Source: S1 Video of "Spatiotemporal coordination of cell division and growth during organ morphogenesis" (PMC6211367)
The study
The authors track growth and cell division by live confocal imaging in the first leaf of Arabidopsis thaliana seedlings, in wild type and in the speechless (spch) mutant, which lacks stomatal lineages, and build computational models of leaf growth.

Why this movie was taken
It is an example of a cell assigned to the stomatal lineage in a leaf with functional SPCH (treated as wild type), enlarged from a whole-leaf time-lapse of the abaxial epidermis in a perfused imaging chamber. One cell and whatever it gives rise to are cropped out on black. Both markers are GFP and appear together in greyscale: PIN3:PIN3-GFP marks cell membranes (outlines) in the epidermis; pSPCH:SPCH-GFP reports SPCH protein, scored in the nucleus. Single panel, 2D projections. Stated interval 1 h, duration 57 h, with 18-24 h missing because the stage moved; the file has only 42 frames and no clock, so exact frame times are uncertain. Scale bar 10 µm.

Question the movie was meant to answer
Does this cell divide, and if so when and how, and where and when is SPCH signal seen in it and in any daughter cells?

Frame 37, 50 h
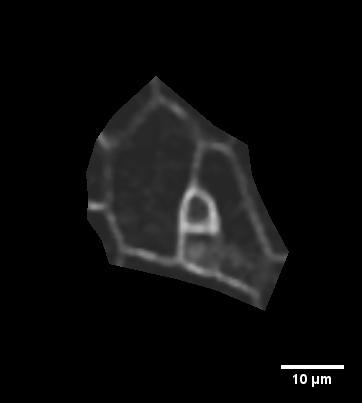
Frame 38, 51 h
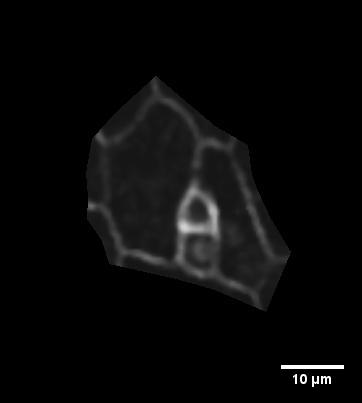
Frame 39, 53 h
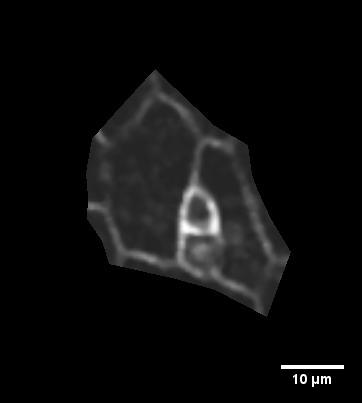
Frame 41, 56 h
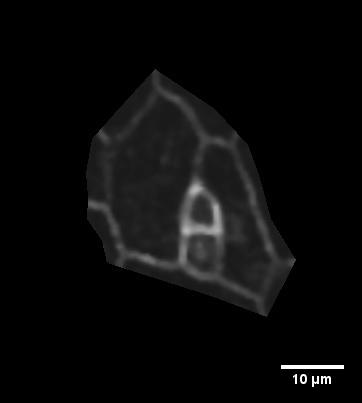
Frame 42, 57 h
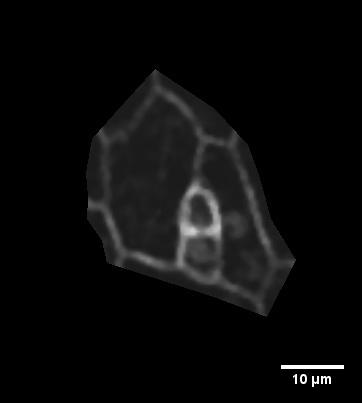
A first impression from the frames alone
The larger basal daughter, not the smaller tip cell, carries the late nuclear signal. Frames: from frame 34 a rounded body about 3 µm across recurs near the middle of the basal cell, clearest in frames 38-40. The tip cell's interior stays dark without a distinct nucleus. Known: the smaller product of an asymmetric stomatal-lineage division usually keeps SPCH, as in the first two divisions here. Inference: the order seems reversed in the third round. Either the tip cell has shut SPCH off on its way to guard mother cell fate while the basal cell keeps or regains SPCH, or the tip nucleus lies outside the projected layer.

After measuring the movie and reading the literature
Larger sister shows late nuclear glow; smaller unclear
In one leaf-cell family filmed once, the larger of two sister cells shows a nucleus-like spot late on while the smaller one looks dark, but a spot in the small cell weaker than its sister's could be hidden by its bright walls.

The first thing to say is what could not be shown. Whether the small tip cell truly lacks nuclear SPCH is tested in only three frames. When I added to the tip an artificial spot as bright as its sister's, it was clearly recovered in frames 39-41 and hardly at all in the other six late frames. A spot a quarter as bright would be missed everywhere. The movie also ends before either daughter's fate, and it has no commitment marker, no separate colour for SPCH and no depth.

With that limit, half of the observation is sound. After the third division the larger, basal daughter carries a rounded body about 2.5-3 µm wide. An axis profile finds it in 9 of 9 frames 34-42, though barely in frame 42, and finds no interior peak in 13 of 13 tip frames 30-42. A stricter test that ignores walls finds it in 6 of 9, frames 36-41. A weaker peak is present in most of frames 27-33, so the signal may be retained rather than regained. A simpler disc test was dropped because it also fired in the tip.

The sisters did start the other way round. Both nuclei are bright in frame 24, the tip is the brighter and diffusely filled sister in frames 27-28, and the basal cell is brighter from frame 34. The older larger sister on the right also shows a faint body, above background in 9 of 9 late frames but only just in four.

S2 Video, one non-stomatal division in the same leaf, shows no round late nuclei by eye, but its numbers do not separate cleanly from texture. It is a visual control only.

The likeliest reading, about 55%, is ordinary. The tip was born at 17.5-19 µm2, below the size at which cotyledon meristemoids usually commit, and its early diffuse glow matches the paper's description of guard mother cell cycles. The larger sister behaves like a ground cell, a cell type known to recover SPCH before dividing again. All of this about fate is inference. The main rival, about 30%, is a tip nucleus masked by its bright outline; low SPCH in guard mother cells has been reported.

The paper says only that one daughter retains SPCH. Figures 7 and 4 do not plot it, and S13 Fig could not be opened. Nearest is PMC11914061, which follows SPCH in larger daughters. What remains new is one sister pair whose order appears to reverse late.

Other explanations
1) The tip also has nuclear SPCH, masked by its bright PIN3 outline or lying outside the projected layer: about 30%. For: in 6 of 9 late frames even a spot as bright as the basal one would scarcely be detected, and a fainter one is missed nearly everywhere; low SPCH is reported in some guard mother cells. Against: no peak in frames 39-41, when a basal-strength spot would show; tip nucleus visible in the same projection in frame 24. 2) Basal body is not nuclear SPCH (autofluorescence, organelle, underlying tissue): about 10%. For: one colour, weak. Against: rounded, 2.5-3 µm, stays in the cell, sometimes ring-like. 3) Gain or projection change at frames 36-37 makes faint nuclei appear: about 5%. For: background jumps 17 to 44 and the strict test is clearest afterwards. Against: strict test already positive in frame 36 and profile positive in 34-36; S2 has a similar background jump at frame 43 with no round nuclei seen by eye.

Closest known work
Nearest: PMC11914061 (opened in passages): nuclear SPCH-YFP followed in larger daughters (ground cells) of cotyledons; falls after birth and rises again in those that will divide. Same: a larger daughter with nuclear SPCH hours after birth. Differs: cotyledon, many cells, no sister-to-sister order after the last division. What is left as new: only the apparent late order within one pair in leaf 1. PMC10881030 (opened in part): small meristemoids commit; SPCH high shortly after birth whatever the fate; MUTE only in committing cells. PMC10016323 (opened in passages): MUTE follows the last asymmetric division; does not image SPCH in the passages read. PMC8009662 (opened in passages): SPCH briefly in both daughters, then preferentially lost in the larger one, the opposite order to that seen here. PMC13286351 (opened in passages): low SPCH detectable in some guard mother cells, which speaks against complete loss in the tip. PMC7046557 (review) seen in searches, not opened.

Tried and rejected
Watershed outlines broke in the basal cell in frames 34, 36-40 and 42. Ray-traced outlines failed for the basal cell in frame 40 and caught only half the meristemoid, so that positive control is void. First nulls included a wall. Disc-minus-surround test rejected because it also fires in the tip. First wall-including peak boxes picked up walls; replaced by interior boxes. In S2 the interior boxes are fixed and clip one early nucleus, so its numbers are not a firm control. SPCH and PIN3 cannot be separated by colour, and z-stacks are not available.

